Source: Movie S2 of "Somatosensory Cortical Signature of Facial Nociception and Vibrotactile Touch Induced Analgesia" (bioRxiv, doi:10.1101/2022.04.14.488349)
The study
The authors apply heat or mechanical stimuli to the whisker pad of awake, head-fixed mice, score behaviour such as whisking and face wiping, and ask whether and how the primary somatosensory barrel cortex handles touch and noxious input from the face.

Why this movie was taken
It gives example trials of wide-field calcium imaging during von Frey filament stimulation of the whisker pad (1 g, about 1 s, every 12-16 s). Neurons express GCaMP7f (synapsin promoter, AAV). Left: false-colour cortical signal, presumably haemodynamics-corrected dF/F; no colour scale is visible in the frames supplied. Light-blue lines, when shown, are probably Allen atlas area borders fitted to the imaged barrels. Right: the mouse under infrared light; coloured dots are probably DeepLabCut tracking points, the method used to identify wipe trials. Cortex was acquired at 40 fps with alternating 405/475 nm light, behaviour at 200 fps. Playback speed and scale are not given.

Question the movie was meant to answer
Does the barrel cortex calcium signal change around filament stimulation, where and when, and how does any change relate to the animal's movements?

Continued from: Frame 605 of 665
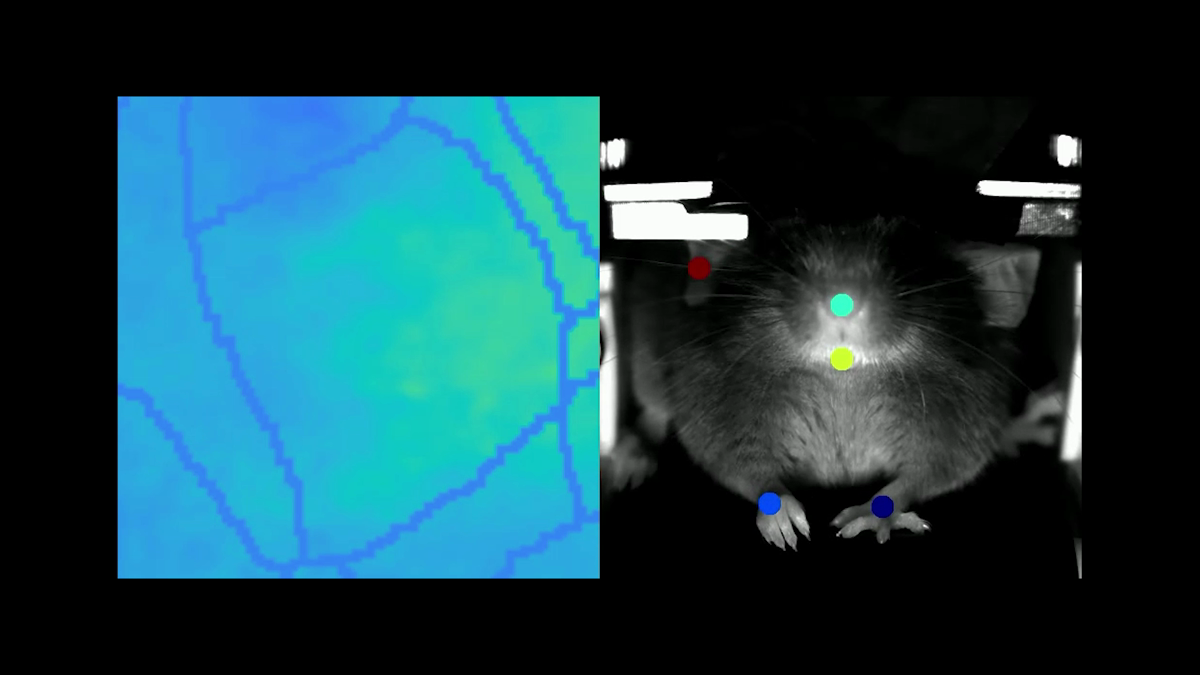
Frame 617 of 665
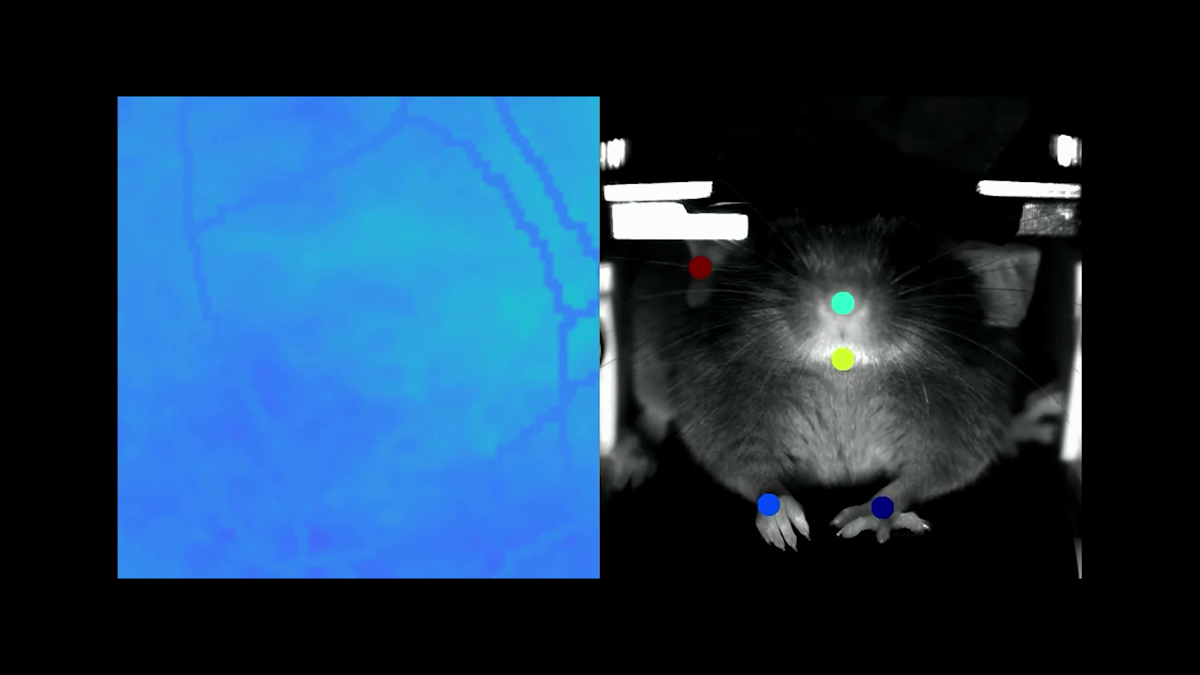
The barrel cortex is shedding its third response while the mouse rests. GCaMP7f signal drops steeply at first and then more slowly, the course expected from calcium clearance and indicator unbinding once strong drive has gone. Both forepaws stay down and open, the nose barely moves and no filament touches the pad, so no visible action or contact shapes this fall, though fine whisking can't be excluded.

The lower and outer field empties first, leaving a weak patch against the inner border and a faint band across the upper field. A similar upper band outlasted the second response, so these sites may be more strongly driven or hold more indicator. The area at the top, lowest at the start, hardly falls and is no longer the lowest, so much of this decline belongs to the regions that responded most, rather than to a uniform loss of arousal. Faint branching lines in the dim lower field are probably vessels, so residual blood-volume change may deepen the low there.

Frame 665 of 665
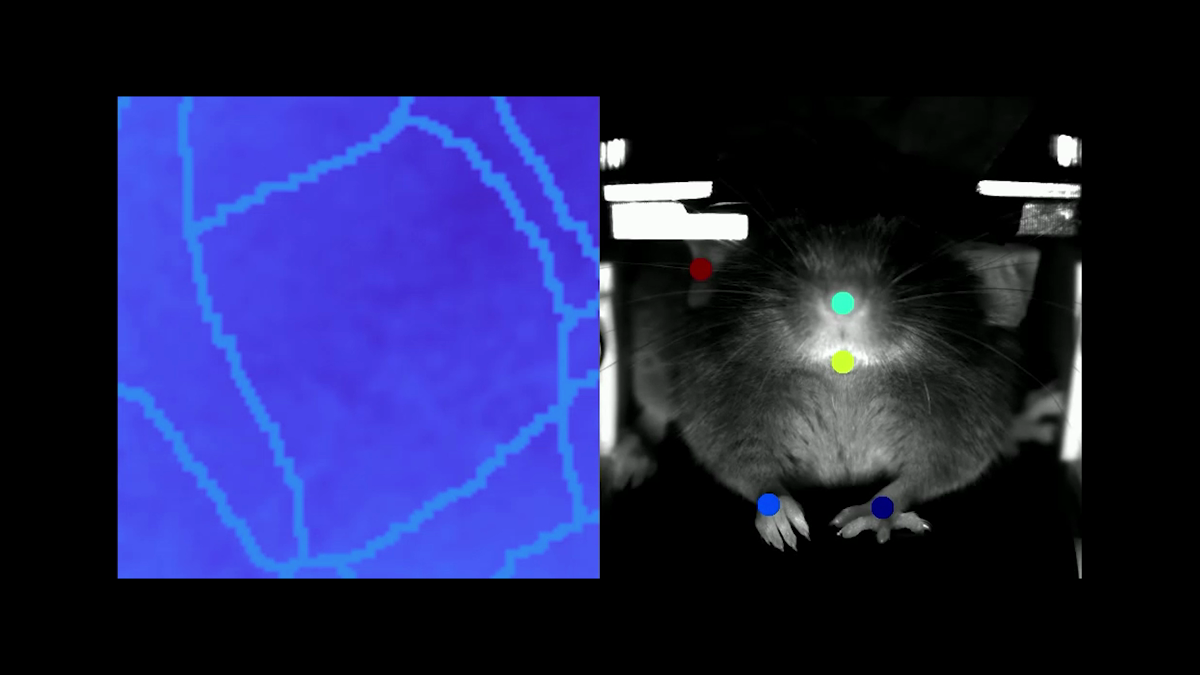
The cortex sheds the rest of its third response and settles to a low floor while the mouse sits still. GCaMP7f signal drops quickly through the whole window, then slows and levels off, as calcium clearance and indicator unbinding would produce once drive has gone. Both forepaws stay open and planted, the face barely shifts and no filament appears, though fine whisking can't be excluded.

The weak patches in the inner field and upper band dissolve in place, and the upper inner field and tissue beyond its border end lowest. They lay within or beside the strongly active region, and a similar low followed the second response. Reduced firing after strong drive could cause this, but so could delayed, incompletely corrected blood-volume change.

Across the three trials, barrel cortex activity rises before each wipe and outlasts it, so the wipe doesn't trigger it; touch, whisking and arousal remain entangled.

Correction: the area at the top dims too, so a window-wide component, perhaps arousal, contributes more than I suggested.

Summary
The barrel cortex turns facial touch into a broad calcium response: in the known pathway, trigeminal afferents reach it through brainstem and thalamus. Over three trials, GCaMP7f signal starts low and fluctuating (frames 91, 283, 483). It lifts modestly across the window around filament arrival (to 149, 343 and 535), then climbs steeply in the barrel field as the filament presses (about 149–161, 343–349, 535–541). The mouse then wipes the stimulated side with that side's forepaw: one stroke in the first trial (161–179), two in the second (349–385), and three in the third after an aborted lift (541–605). Activity rises again around the strokes that reach the pad or coincide with the filament's release, probably because whiskers and skin are deflected. It fades once paw and filament have left the pad (about 179–283, 385–471, 605–665), consistent with lost drive, calcium clearance and indicator unbinding. The last two trials end with a low cortex and a still mouse; in the first, a bout of whisking without touch (about 251–275) brings only a small rebound.

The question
Partly answered. Barrel cortex calcium clearly rises around stimulation in all three trials, most strongly in the barrel field but spreading beyond it. The steep rise comes with filament pressure while both forepaws are down (149–161, 343–349, 535–541), so the wipe doesn't start it. Activity outlasts the wipe (191, 385, 605). If the marker lasts the stated one second or so, the paw first lifts about 0.1–0.4 s after the tip reaches the pad.

Whiskers start to move as the filament comes in on every trial, so touch and whisking overlap. The later whisking bout moves the whiskers about as much but raises the signal several times less, so whisking alone is an unlikely explanation; whisking without touch also changes few superficial barrel neurons in resting mice (PMC6565743). That is one bout, just after a strong response. Arousal and wipe preparation can't be separated, since the mouse wiped in every trial. The movie can't show whether the response reflects pain or drives the wipe. Without a colour scale, absolute size stays unmeasured.

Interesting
1. Cortical calcium does not simply follow the paw. It levels off briefly as the paw reaches the face in the first trial, climbs throughout in the second, and falls across the third trial's first two strokes, which leave the filament bowed in place. Adaptation to steady pressure, movement-related gating, or fresh touch when a stroke hits the filament could explain the difference. Sure of the timing, unsure of the cause. Compare strokes that hit and miss the filament, and wipes after whisker trimming or local anaesthesia of the pad.

2. A weak rise precedes visible contact in all three trials, led by the area at the top of the map, while whiskers and face are almost still. It could reflect arousal or device cues; recording misalignment is possible. Moderately sure. Use sham approaches, masked sound, contact sensing and pupil tracking.

3. After responses, signal falls low, sometimes within or beside the strongly active field (247, 471, 665). It could be reduced firing, or uncorrected blood-volume change. Low confidence. Record spikes electrically, and image GFP controls.

